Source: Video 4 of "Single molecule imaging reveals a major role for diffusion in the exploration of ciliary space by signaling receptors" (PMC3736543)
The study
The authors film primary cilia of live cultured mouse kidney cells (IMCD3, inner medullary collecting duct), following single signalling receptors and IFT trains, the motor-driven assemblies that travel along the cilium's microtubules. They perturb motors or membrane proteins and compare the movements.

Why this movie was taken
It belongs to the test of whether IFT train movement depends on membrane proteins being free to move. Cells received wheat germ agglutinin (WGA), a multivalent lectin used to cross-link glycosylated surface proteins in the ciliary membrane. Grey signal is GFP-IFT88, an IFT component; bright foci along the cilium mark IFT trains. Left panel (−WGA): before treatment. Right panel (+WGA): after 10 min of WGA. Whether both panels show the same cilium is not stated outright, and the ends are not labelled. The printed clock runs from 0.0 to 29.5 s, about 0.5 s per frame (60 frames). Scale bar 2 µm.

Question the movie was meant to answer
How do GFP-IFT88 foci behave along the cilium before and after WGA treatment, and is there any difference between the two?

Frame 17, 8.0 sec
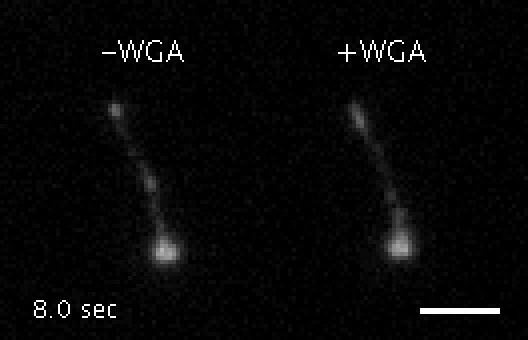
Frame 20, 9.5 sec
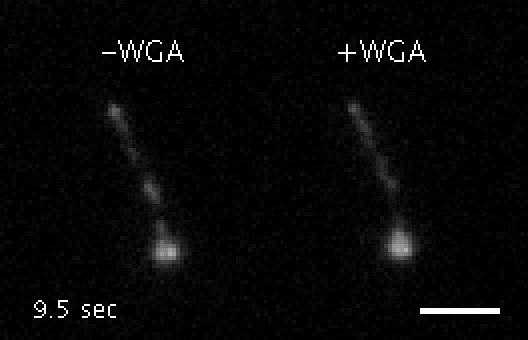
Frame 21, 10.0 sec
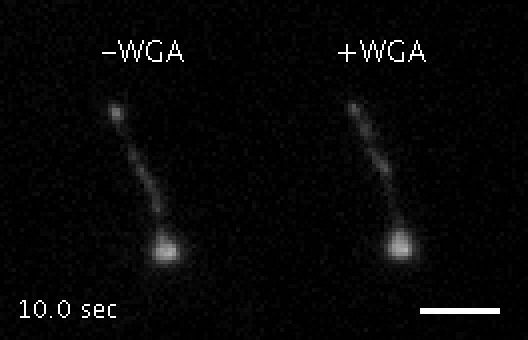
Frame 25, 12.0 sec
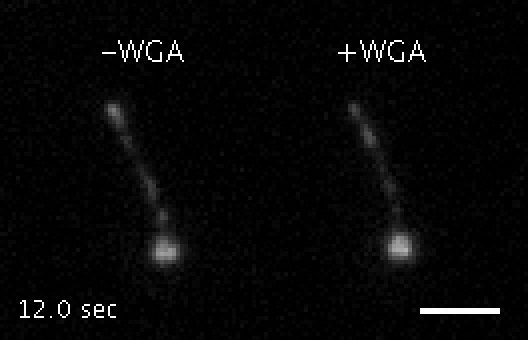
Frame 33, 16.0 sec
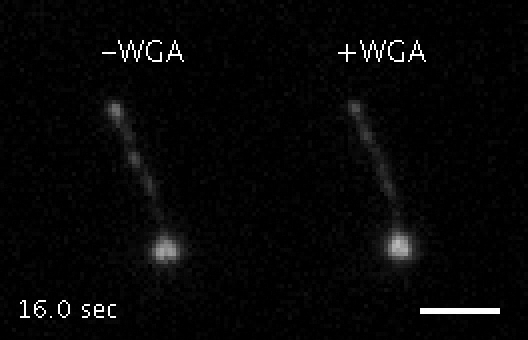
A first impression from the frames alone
IFT88 trains complete runs in both directions after 10 min of WGA, so train motion is separable from membrane protein mobility. Seen: a bead advances from the proximal shaft at about 8.5 s and merges with the tip signal by 13.5 s (about 0.4 µm/s). A focus from behind the tip descends from about 15 s and becomes continuous with the basal pool by 23.0-23.5 s (about 0.25-0.3 µm/s). Baseward pace matches the untreated tracks. Known: trains can bind membrane proteins, and WGA cross-links surface glycoproteins. Inference: either trains do not stay stably attached to cross-linked proteins, or the link slips or releases within seconds. Persistence of baseward as well as tipward runs means both motor systems still work. Tipward speeds overlap but tend lower, so a small drag effect is not excluded.

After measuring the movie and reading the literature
Cilium cargo trains run despite lectin-locked membrane proteins
In the one filmed cilium treated for ten minutes with a lectin that freezes membrane proteins, internal transport trains still travel most of its length both ways, which is the result the source paper filmed, counted and plotted.

Motors carry trains of IFT proteins out to the tip of the primary cilium and back. Can trains still move when proteins in the surrounding membrane are cross-linked by the lectin WGA?

What this movie cannot test comes first. It has no membrane marker and no mock-treated series, and shows one cilium per condition, so neither immobility of the membrane in this cilium nor the cause of any speed change can be read from it.

The observation holds. In the one +WGA cilium, a search without hand-drawn guides finds one tipward run (0.40 µm/s, 9.5-13.8 s) and two baseward runs (both 0.30 µm/s), all above every frame-shuffled version; they include both runs the first reader named, at the speeds given. Base drift is about 0.1 µm. The ends of the runs blend into tip and basal signal, so 'complete' means most of the shaft. Some checks went the other way. A mirror line was as bright as the tipward track, and its tracking scatter was little better than shuffled. Guided speeds depend on the guide, 0.39-0.56 µm/s for the tipward run. In the untreated cilium the same search found two baseward runs but no tipward run above chance (p = 0.13), so the faster untreated tipward speeds (0.67-0.84 µm/s) remain by-eye, guided measurements.

The interpretation, that train movement is separable from membrane protein mobility, gets its support from the paper. In Video 3 the bleached half of one WGA cilium ends at 6% of the unbleached half, against 68% untreated. Five of five WGA kymographs show static SSTR3. Fig 6A shows moving IFT88 beside static SSTR3 in a simultaneous recording, most clearly in the tipward direction. Two parts go further than the data: slip or release of the link was not observed, and only SSTR3 was measured. The matching baseward pace is not general: over 16 cilia and 514 tracks both speeds fall slightly and significantly, and return trains become rarer.

All of this is in print. Fig 6B looks like the kymograph of this very movie, and the text draws the conclusion from Video 4. Elsewhere, Chlamydomonas trains couple to membrane glycoproteins and a few pause on surface adhesion, and worm OCR-2 connects to and disconnects from trains. Uneven speed within the two named runs is not claimed as lectin-induced stalling, since crossing foci and the tip explain it more simply.

Verdict: real, broadly well read, already reported; nothing is left as new.

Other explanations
1. Flicker or drift: rejected for the named runs, though two weaker checks on the tipward run did not discriminate. About 2%.

2. WGA did not immobilise membrane proteins in this particular cilium: not excluded by the movie, unlikely from the companion data. About 5%.

3. Trains stay attached to a membrane subset that WGA does not lock: not tested; only SSTR3 was measured. About 15%, can coexist with the main explanation.

4. Mild drag or fewer return trains: the fall itself is plotted. Whether WGA drag, light exposure or elapsed time causes it is untested, as no mock-treated series is shown. In this movie the tipward slowing (0.40-0.58 against 0.67-0.84 µm/s) rests on 2 and 3 guided runs, with the untreated ones not verified guide-free.

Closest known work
PMC3736543 (source; opened): the same movie and conclusion, with pooled numbers. Nothing in the finding is left as new.

PMC3679542 (Chlamydomonas surface motility; opened in passages): trains couple to membrane glycoproteins and a small fraction pause when these adhere to the surface. Same question; differs in organism, in adhesion instead of lectin, and in finding pauses.

PMC9300729 (OCR-2 in C. elegans cilia; opened in passages): a membrane protein alternates between diffusion and IFT transport, connecting and disconnecting. Agrees with transient coupling; no lectin cross-linking in the passages read.

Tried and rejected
Flicker, drift and duplicated frames as causes. The mirror line and tracking scatter did not support the tipward run. Guided speeds proved guide-dependent, so their small errors are withdrawn. An automatic comparison of tipward speed between panels failed, because the search does not detect the fast untreated runs (p = 0.13). Equal baseward pace as evidence of no effect is rejected by the pooled data.

